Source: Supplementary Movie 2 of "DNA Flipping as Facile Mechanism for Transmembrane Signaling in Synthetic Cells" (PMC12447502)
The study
The authors make giant unilamellar vesicles (GUVs; cell-free lipid vesicles, mostly DOPC), add cholesterol-tagged single-stranded DNA (Chol-ssDNA) outside, and test how this DNA interacts with the membrane and with DNA enclosed inside.

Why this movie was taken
It belongs to the real-time confocal time-lapses used to study the mechanism in individual vesicles and their surroundings. The single fluorescent channel (cyan) is most likely the encapsulated dye-labelled ssDNA reporter (Atto565 in the matching figure), which can pair with the Chol-ssDNA. Its signal shows where the reporter is: free in the vesicle interior or held at the membrane. In the standard protocol, unlabelled scavenger DNA outside neutralises leaked reporter; the exact conditions for this movie are not stated. The left side is a fixed text panel; the image is on the right. Thin rectangles drawn by the authors mark vesicles to watch. Scale bar 10 µm. No clock is printed and the frame interval is not given.

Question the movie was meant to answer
Does the reporter distribution or the state of individual vesicles change over time, and is this related to their surroundings?

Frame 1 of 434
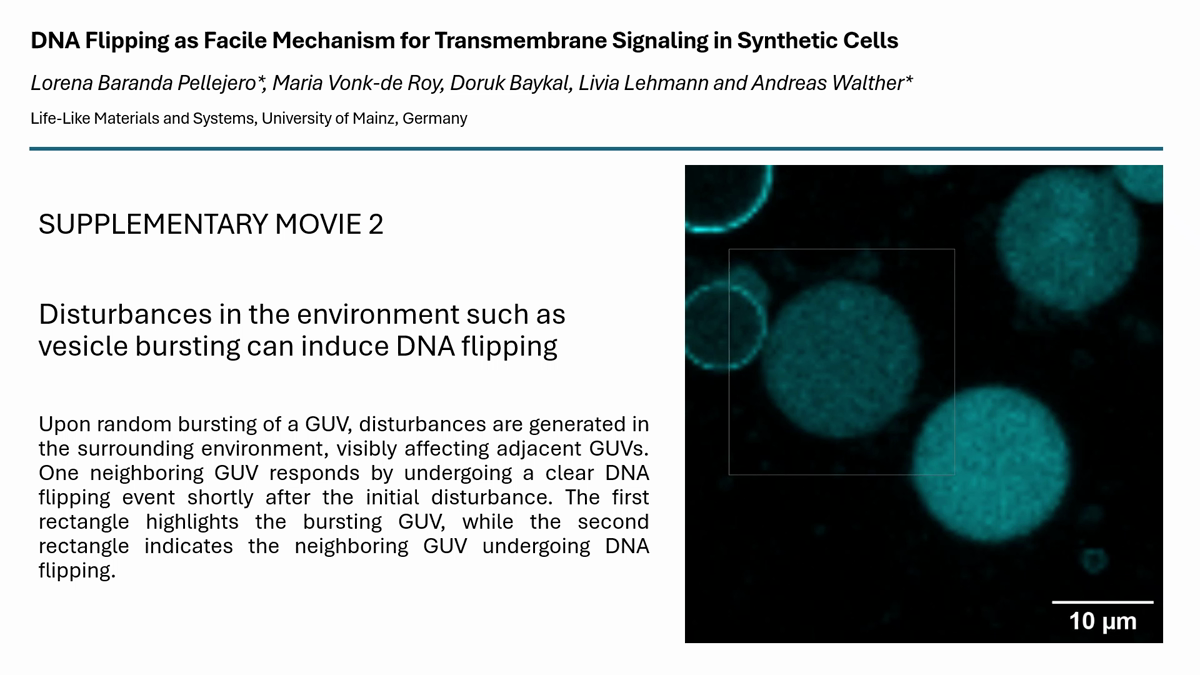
These vesicles are synthetic cells without metabolism or proteins: a mostly DOPC bilayer encloses reporter ssDNA, while Chol-ssDNA is supplied outside. Cholesterol should anchor that DNA in the outer leaflet, but its charged, hydrated strand cannot easily cross the oily bilayer core, so an intact membrane keeps the two partners apart. If Chol-ssDNA flips inward, probably through a transient pore or defect, it can capture reporter by base pairing and hold it on the inner leaflet. The lumen would then empty as the rim brightens. The experiment asks whether a disturbance, here a neighbour's bursting, can trigger that switch.

At the start the population is already mixed. The boxed vesicle, about 15.7 µm across, and its large neighbours hold reporter throughout their lumens without a bright rim, so most of their reporter is still free and their membranes still retain it. Their unequal brightness probably reflects unequal loading or earlier partial leakage. Two other vesicles have bright rims, as expected after flipping. One has a nearly dark lumen; the other, beside the boxed vesicle, has a dim lumen and so may still hold some free reporter. Confocal imaging cannot tell which leaflet holds the reporter, however, so leaked reporter captured outside remains possible, although scavenger DNA, if present, would oppose that. The boxed vesicle is the one the authors identify as about to burst; it is still round and filled.

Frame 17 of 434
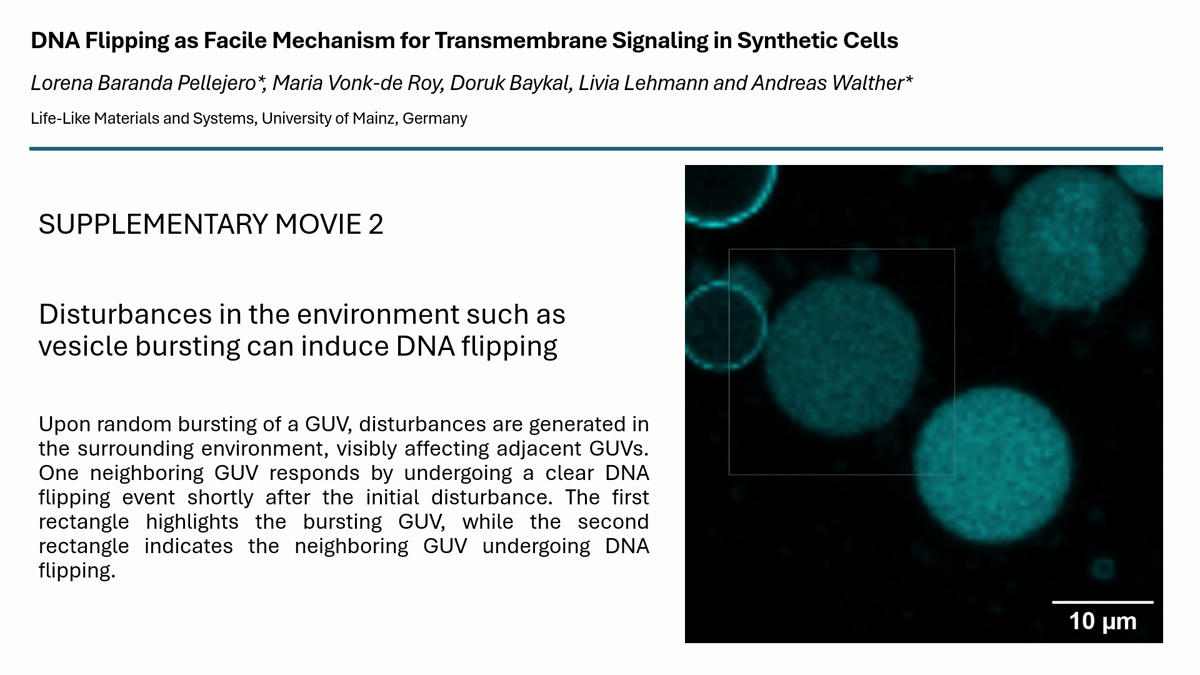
The vesicles stay in their starting states, which gives a baseline before the burst. The boxed vesicle and its bright neighbour remain round and evenly filled, with no rim building up, so their bilayers are still retaining free reporter and any capture at the membrane is too slow to see. The two rim-labelled vesicles keep their bright rims, as expected if base pairing and the cholesterol anchor hold reporter stably at the membrane. The vesicles shift only slightly, while a much smaller one below them wanders further, consistent with gentle drift and Brownian motion.

The filled vesicle farthest from the rim-labelled pair is less uniform: it has a brighter patch inside, present from the start, that changes shape and place without becoming stronger. Free ssDNA should even out across such a lumen in about a second or less, so a lasting patch probably means reporter held on internal membranes, or another vesicle overlapping the focal plane. Without a bright rim or an emptying lumen, it is not evidence of flipping.

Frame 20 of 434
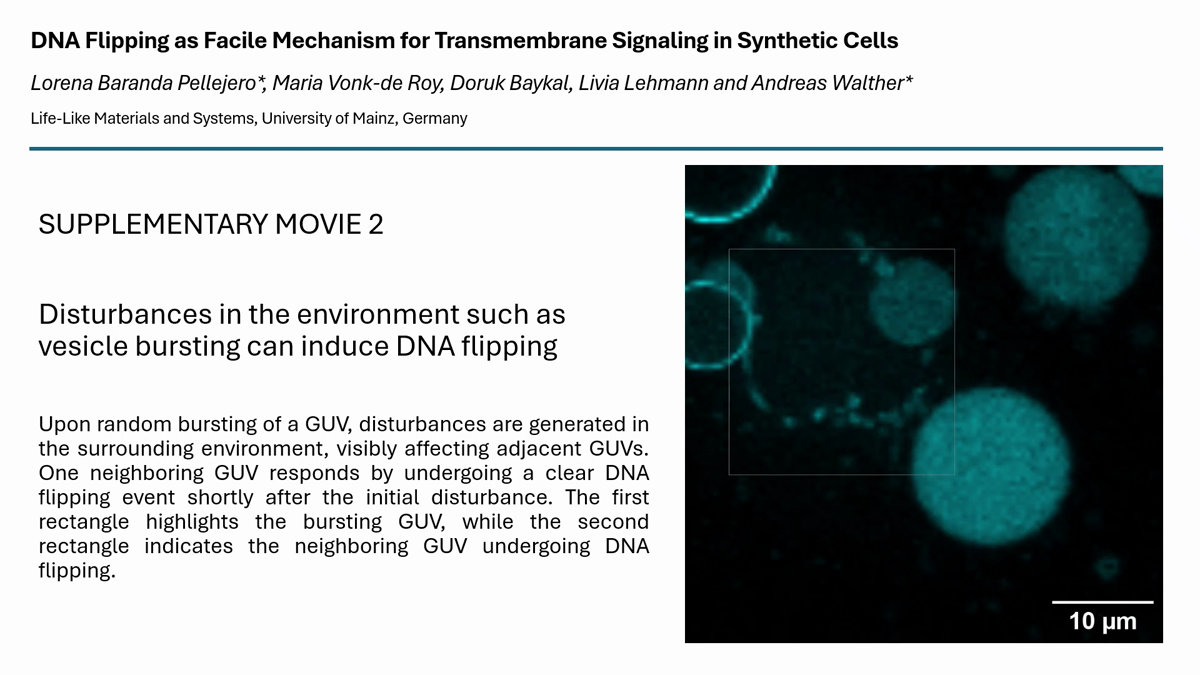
The boxed vesicle has burst, losing its bilayer barrier between one image and the next. Its footprint keeps about a quarter of the former lumen brightness, as a haze edged by labelled fragments lying roughly along the old boundary. The freed reporter is probably still diffusing into the large outer volume, where dilution should hide it. The fragments are probably collapsed membrane carrying reporter paired with Chol-ssDNA, since free strands would not stay in clumps.

A filled vesicle about 8.6 µm across, nearly as bright as the lost lumen, now straddles the edge of the old footprint, with its centre about 1 µm outside it in a place that was dark before. It could be a resealed piece of the parent that trapped some contents: in charged vesicles opened by electric pulses, partial bursting can leave a smaller closed vesicle joined to membrane tubules (PMC8188222). A separate vesicle carried into focus is also possible; these frames cannot decide.

The nearby rim-labelled vesicle has shifted about 1.5 µm away, suggesting a mechanical push or outflow. The bright neighbour remains filled without a rim, so no flipping yet. The distant vesicle still shows its internal patch.

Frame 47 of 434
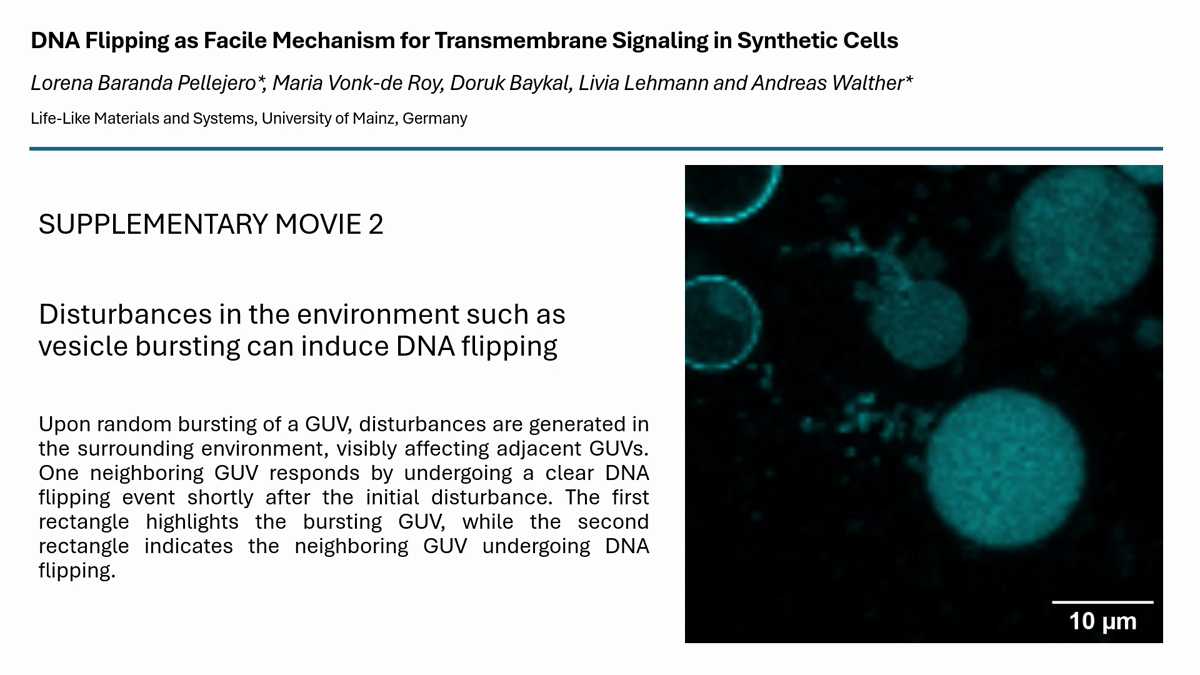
The burst vesicle's remains are collapsing into loose membrane tangles, while the intact neighbours keep their contents. The faint haze in its old footprint soon clears, as expected if the last free reporter diffuses away. The labelled fragments, first strung along the former boundary, gather into two irregular strands: one beside the bright neighbour, the other joined to the small filled vesicle. They remain labelled, supporting membrane-held reporter; the lower strand's later break-up could be fragmentation or movement out of focus.

The small vesicle stays round and filled, so its membrane is sealed. Its strand moves with it, making a resealed remnant of the parent somewhat more likely, although debris could simply have stuck to it.

Several vesicles drift about 1 µm the same way, which suggests bulk flow. The nearby rim-labelled vesicle now shows a faint inner patch, probably the filled object that overlapped its edge earlier. The bright neighbour, despite adjacent debris, shows neither rim nor lumen loss: the disturbance has not yet produced visible flipping.

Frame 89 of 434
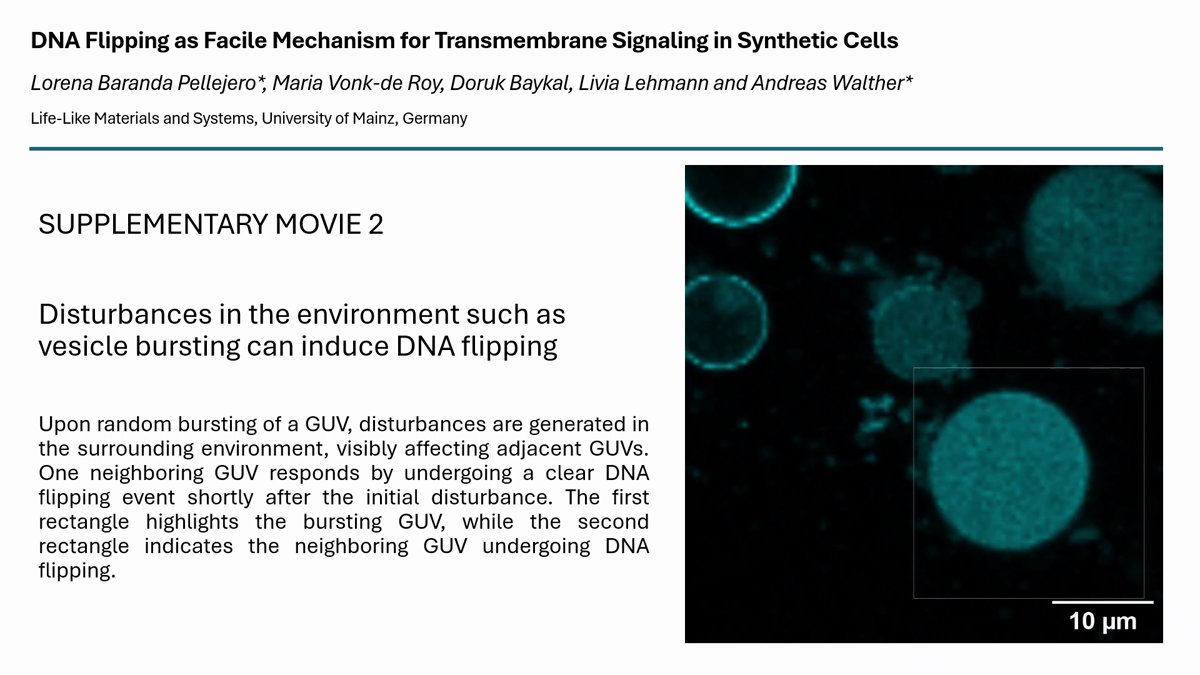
The bright neighbour, now boxed by the authors as the vesicle that will flip, has briefly leaked and begun to capture reporter at its membrane. In a single image, as the box appears at frame 62, a haze of reporter spreads outside it on the side turned away from the burst debris, brightest against its membrane and fading with distance. In the same step the vesicle narrows by about 2% (15.6 to 15.3 µm) and moves about 0.7 µm away from the haze. A tense membrane that opened a pore and expelled some contents would explain all three. The haze has mostly gone by the next image and the vesicle widens again, so the pore probably resealed; pores in osmotically swollen vesicles also close within about a second (PMC4197780).

A faint edge of bound reporter appears first along this leaking side, then extends part of the way round. This fits Chol-ssDNA entering through the pore and spreading in the inner leaflet. Its lumen stays filled, but since frame 58 it has dimmed by about 12%, against 6–8% in the other filled vesicles, so it is losing free reporter beyond any bleaching.

The burst remnants compact: the upper tangle pulls in against the small filled vesicle, and debris beside the boxed vesicle gathers into a loose cluster. That cluster lies away from the leaking side, so debris contact probably did not make the pore directly; flow from the burst, or swelling of the vesicle itself, remains possible.

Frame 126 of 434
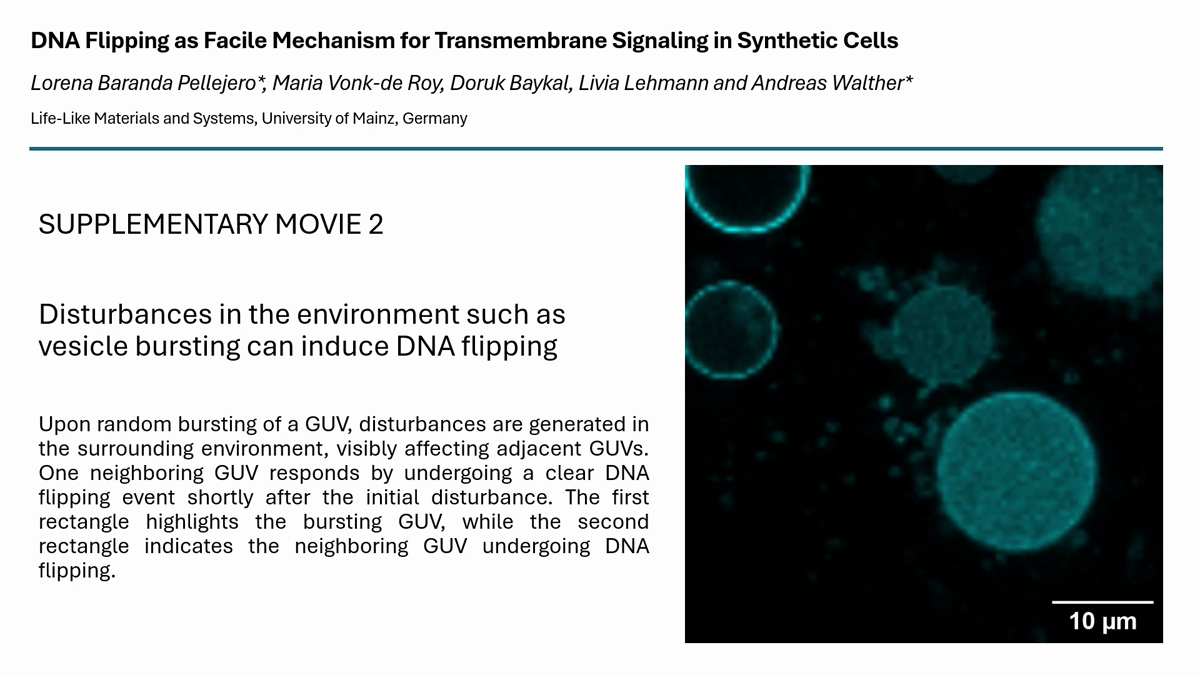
The flipping vesicle now holds reporter at its membrane all the way round. Around frame 96 a second, much fainter haze appears outside the side that leaked before, and the rim there brightens ahead of the rest, which catches up by about frame 120. The same site may have reopened briefly and let in more Chol-ssDNA, which then spread sideways through the fluid bilayer. The entry side is therefore readable from the early, uneven rim but no longer from the even one.

The lumen stays filled, but since just before the leak it has dimmed by about 22%, against 10–13% in the other filled vesicles, so bound and leaked reporter together are still a modest share. It shows no depleted zone beneath the rim, as expected if free reporter mixes faster than it is captured; the supply of Chol-ssDNA to the inner leaflet is therefore probably limiting. The vesicle stays round and even widens slightly, so any opening was short-lived. Leaked reporter captured outside would also start at the leak, but the earlier burst freed reporter nearby without giving this membrane a rim, which makes that less likely.

The response is selective: the distant filled vesicle develops no rim, and the small one, despite plenty of debris, has only patchy label on its edge. The remaining burst debris breaks into smaller, scattered pieces.

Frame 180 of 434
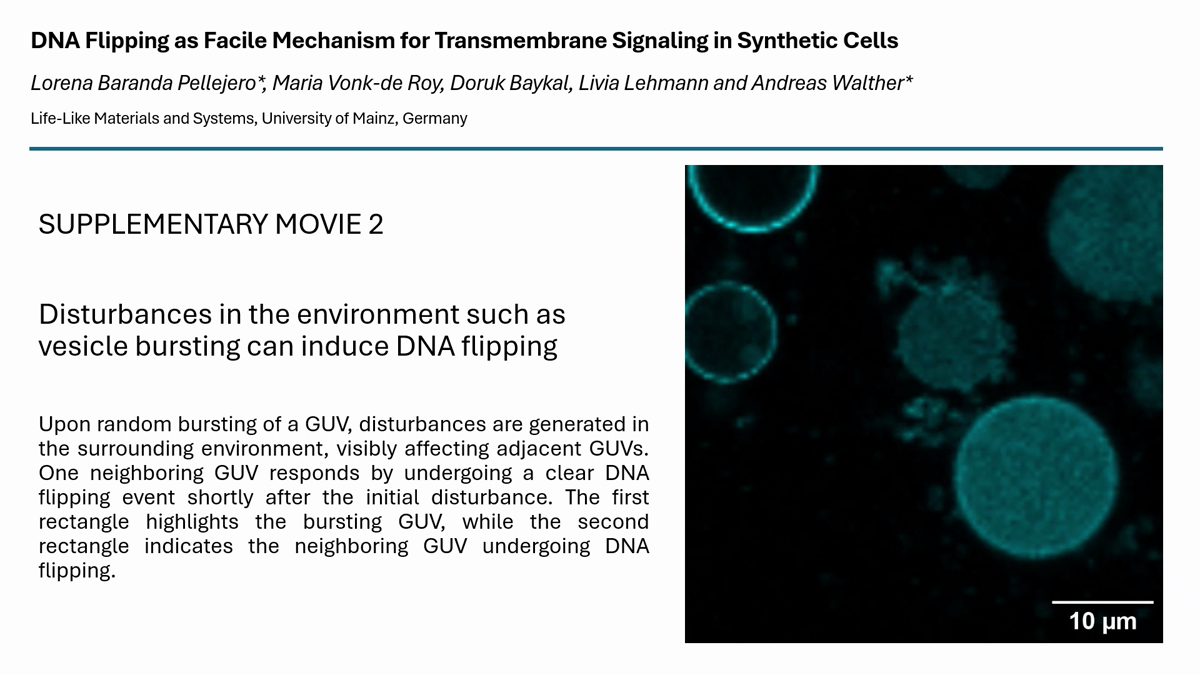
The flipping vesicle seems to have stalled in a partly switched state: its thin rim persists all the way round, but neither strengthens clearly nor drains the filled lumen. Reporter is still plentiful, so capture is probably limited by how little Chol-ssDNA has reached the inner leaflet. A brief opening that resealed after admitting a few strands would fit, as would continued entry too slow to see here. The round, unshrunken outline supports a largely sealed bilayer.

The small filled vesicle carried a tiny filled vesicle on its debris-covered side, seen most clearly midway through and then lost from view. It may have fused, detached or left the focal plane; the host's slight apparent widening is too small to show fusion. The host and the distant vesicle stay filled without a clear continuous rim, so the response remains selective.

The flipping vesicle drifts about 2 µm, while the nearby rim-labelled one barely moves, perhaps because it adheres to the surface. Burst debris keeps rearranging but remains labelled, consistent with stable membrane-held reporter.

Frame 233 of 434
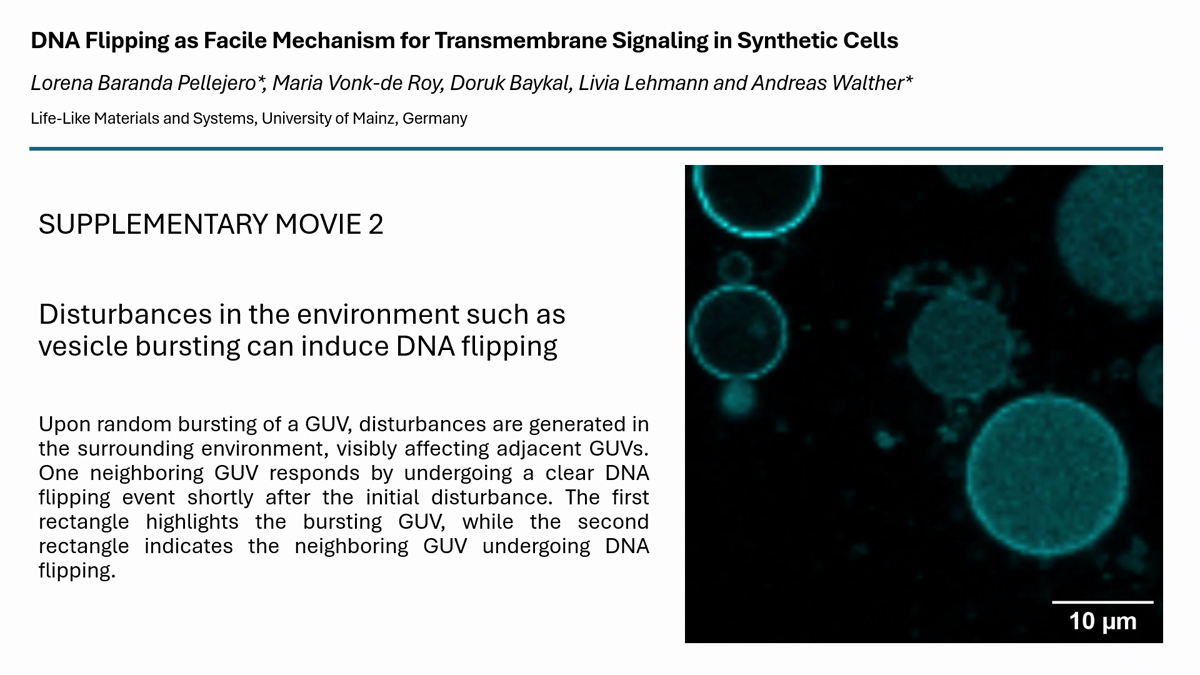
The boxed neighbour has resumed capturing reporter at its membrane after a pause. Its rim hardly changes until about frame 195; then, from one image to the next, it brightens first along a different side, the one facing away from the other vesicles, and the gain spreads round the whole circumference by about frame 229. In that same step the vesicle narrows by about 2% (16.7 to 16.4 µm) and afterwards widens again, as it did at the first leak. A second brief opening that admitted more Chol-ssDNA is therefore likely, although no clear haze of escaped reporter appears this time. The nearby rim-labelled vesicle narrows in the same image, so a small focus change may contribute, but it would not easily explain a gain that starts on one side and then spreads. The lumen dims by about 10% over the interval, against 3–6% in the other filled vesicles, and remains well filled. Capture thus advances in steps, not at a steady rate.

The small filled vesicle lies slightly closer to it, with labelled debris between them. Its edge carries patchy label but no continuous rim, while the distant vesicle shows none. The lower debris stretches out and breaks into separate clumps.

The nearby rim-labelled vesicle now drifts about 1 µm with the others, weakening the idea that it is firmly attached. Beside it, a tiny rim-labelled vesicle and a tiny filled one come into view, probably by drift or focus, again showing that membrane state varies between vesicles sharing the same surroundings.

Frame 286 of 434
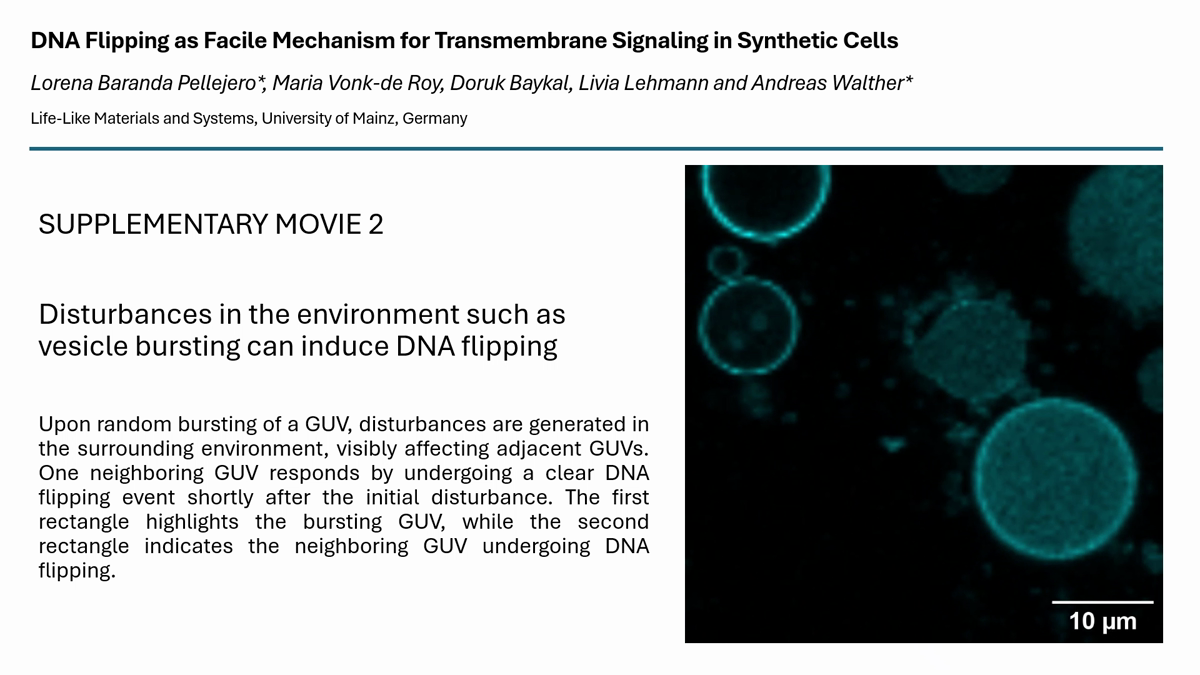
The flipping vesicle holds its partly switched state: its rim stays bright and continuous over a filled lumen, with no further change large enough to separate from frame-to-frame noise. Bound reporter is being retained, and any further capture is slow.

The small filled vesicle is now changing shape. Its side facing the rim-labelled vesicles draws out into a blunt point, with a thin labelled strand arching beside it, while debris gathers between it and the flipping vesicle. A bilayer with some slack can be deformed by weak forces, so adhering debris is probably pulling on it. Its lumen keeps its reporter, so the membrane remains sealed despite this strain. Label now marks somewhat more than half of its outline, in patches; adhering debris could account for this, but weak capture at its own membrane cannot be excluded.

The tiny vesicle I called filled briefly shows a bright rim and dimmer lumen before fading; it was probably rim-labelled too, viewed near its cap. The neighbouring rim-labelled vesicle now shows two or three faint, shifting patches that stay within its outline, suggesting small enclosed vesicles rather than an overlapping object.

